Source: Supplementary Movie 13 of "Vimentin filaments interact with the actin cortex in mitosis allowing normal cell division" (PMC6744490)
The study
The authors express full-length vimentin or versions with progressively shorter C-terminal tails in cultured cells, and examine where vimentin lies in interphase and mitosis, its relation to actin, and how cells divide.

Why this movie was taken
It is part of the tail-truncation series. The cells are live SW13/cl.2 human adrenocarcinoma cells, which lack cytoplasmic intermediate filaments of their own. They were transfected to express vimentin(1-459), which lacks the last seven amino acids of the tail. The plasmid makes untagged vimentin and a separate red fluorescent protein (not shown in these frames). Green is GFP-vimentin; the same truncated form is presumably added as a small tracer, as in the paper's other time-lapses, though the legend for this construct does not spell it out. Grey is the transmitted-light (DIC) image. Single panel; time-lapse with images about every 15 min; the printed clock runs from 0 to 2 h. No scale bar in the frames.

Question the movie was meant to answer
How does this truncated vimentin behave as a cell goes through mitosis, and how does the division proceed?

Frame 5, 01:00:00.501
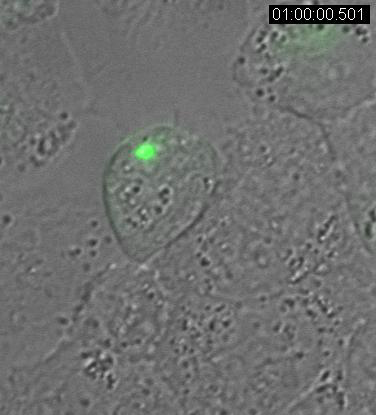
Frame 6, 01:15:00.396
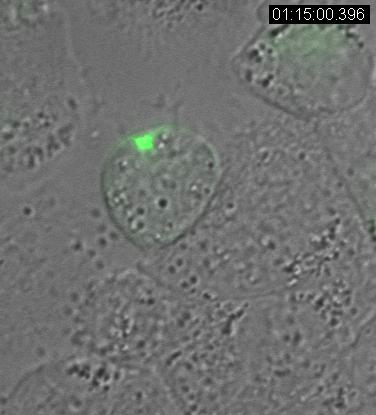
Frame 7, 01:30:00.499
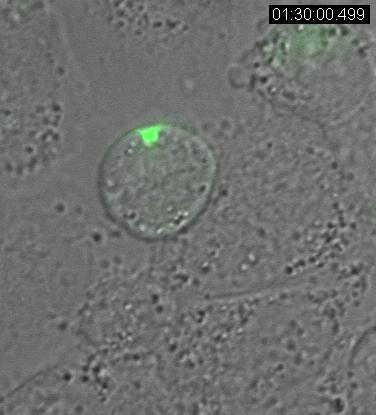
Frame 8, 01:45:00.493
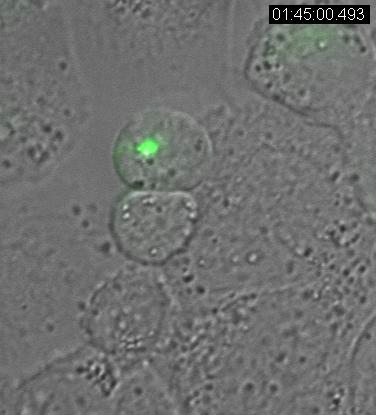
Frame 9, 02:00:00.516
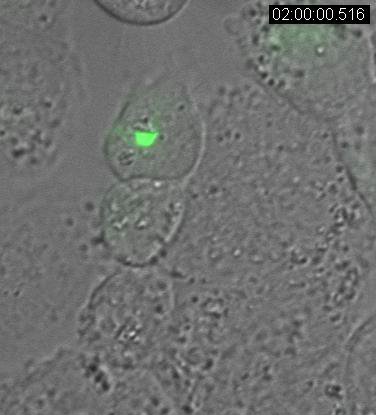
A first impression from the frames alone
Nearly all visible vimentin passes as one intact mass to a single daughter, yet the cell still cleaves. Seen: the single saturated mass present before division lies in one daughter at 1:45 and 2:00. The sister has only faint haze. The furrow closes in this plane and does not regress by 2:00. Established: aggresome-like bodies can be inherited by one daughter without blocking cytokinesis, and full-length vimentin in this cell line can instead redistribute peripherally in mitosis. Inference: loss of seven tail residues may allow a condensed state that is never dismantled in mitosis. The sisters would then differ in intermediate filament content and perhaps in mechanics. One cell cannot show that the truncation causes this.

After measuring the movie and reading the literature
Clumped vimentin goes mostly to one daughter cell
In one filmed cell making slightly shortened vimentin, the single clump of that protein went to one daughter and the other kept only a dim remainder; the source paper already reports this, in what appears to be the same cell.

What cannot be tested comes first. One cell with this construct carries a clump through division, so nothing here shows that losing seven tail residues causes it. There is no marker for centrosome or aggresome, no stain for untagged vimentin and no turnover measurement, and only one interval is filmed after cleavage.

Within those limits the observation holds, in 1 of 1 cell. A single bright mass is present from the first frame and lies wholly in the upper daughter at 1:45 and 2:00; no second mass appears. 'Intact' needs care: area and summed signal fall about a quarter before division. 'Nearly all' is too strong: the clump-bearing daughter holds 82-86% of displayed green and the sister's haze is clearly above areas without green. The clump is saturated, so these are shares of the display.

In the other movies, the clump goes to one daughter in 3 of 3 with shorter tails (1-411, 1-423, 1-448), the sister holding 0-3%. The authors chose these as examples of asymmetric partition, so they give no frequency. One 1-459 cell without a clump splits its green evenly, 51-52%. Full-length vimentin speaks partly against a simple contrast: two measured divisions give 65% and 75-79%, the latter with overlapping daughters, and a reviewer also noticed inequality. What distinguishes the present cell is the persisting mass, not the share; in the lower full-length cell a bright mass disperses between the first two frames.

The simplest reading is that a body which stays in one piece cannot be shared. Failure to dismantle is inferred. Evidence on the truncation is mixed: about 18% of 1-459 cells have small bundles or curls and network coverage falls with truncation (Fig. 7n), yet GFP-vimentin(1-459) alone forms short filaments and reaches the periphery about as well as full-length (Fig. 8a,e). Spindle-pole attachment, as for aggresomes, remains possible. Differences in mechanics between sisters are untested.

The source paper already reports the finding. The movie is titled as asymmetric partition, the text says bundle-bearing 1-459 cells give one daughter most of the vimentin, and Fig. 7l shows what appears to be this same cell, with arrows to the sister's 'vimentin vestige'. Daughter shares are plotted only for full-length and 1-411 (Fig. 2d). Aggregates caged by vimentin passing to one daughter are also known. What is left is a measured share in one cell, so interest is low.

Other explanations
1. Centrosome/aggresome-linked inheritance. For: aggresomes caged by vimentin do this. Against: no marker here; the clump sits near the cell edge. About 0.3, compatible with the main explanation. 2. Expression level or GFP tag rather than truncation. For: a neighbouring non-dividing cell and, at frame 1, the lower dividing cell in full-length Movie 1 hold bright compact masses. Against: in that dividing cell the mass disperses by the next frame; Fig. 8a shows GFP-vimentin(1-459) elongates nearly like full-length, and in Fig. 1d the amount of 1-411 plasmid hardly changes condensation (not tested for 1-459). About 0.25 as a contributor. 3. Focus or saturation illusion, with the sister holding comparable vimentin out of plane. Against: two time points, and haze is detected in the sister. About 0.05. 4. Ordinary unequal division as in full-length cells. For: 0.65 and 0.75-0.79 in Movie 1; a reviewer noted it too. Against: those have no single persisting mass. About 0.15.

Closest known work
Nearest: PMC6744490 (source; passages and figures opened): same construct, apparently same cell, same conclusion; nothing left as new beyond a measured share. PMC1750924 (passages opened): vimentin-caged polyglutamine aggresomes pass to one daughter and cytokinesis completes; differs in cargo and in having centrosome staining. PMC7658978 (passages opened): caged vimentin with aggregates partitions asymmetrically in differentiating stem cells; differs in using full-length vimentin with aggregates or stress. PMC4783030 (search listing only): GFAP, a related filament, unequal in dividing glioma cells.

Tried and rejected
Clump splitting: none seen. Sister haze as background: rejected. First Movie 12 masks missed the cells (0.085); value discarded, corrected 0.51-0.52. Movies 4, 8 and 11 remeasured with tighter masks at or near cleavage, same result. Using share alone as the criterion: rejected, because a full-length pair reaches 0.75-0.79. Earlier statement that GFP fusions of truncated forms elongate poorly withdrawn for 1-459 after seeing Fig. 8a. Stiffness, cycle time and network re-formation in the sister: not testable, film ends at 2:00.

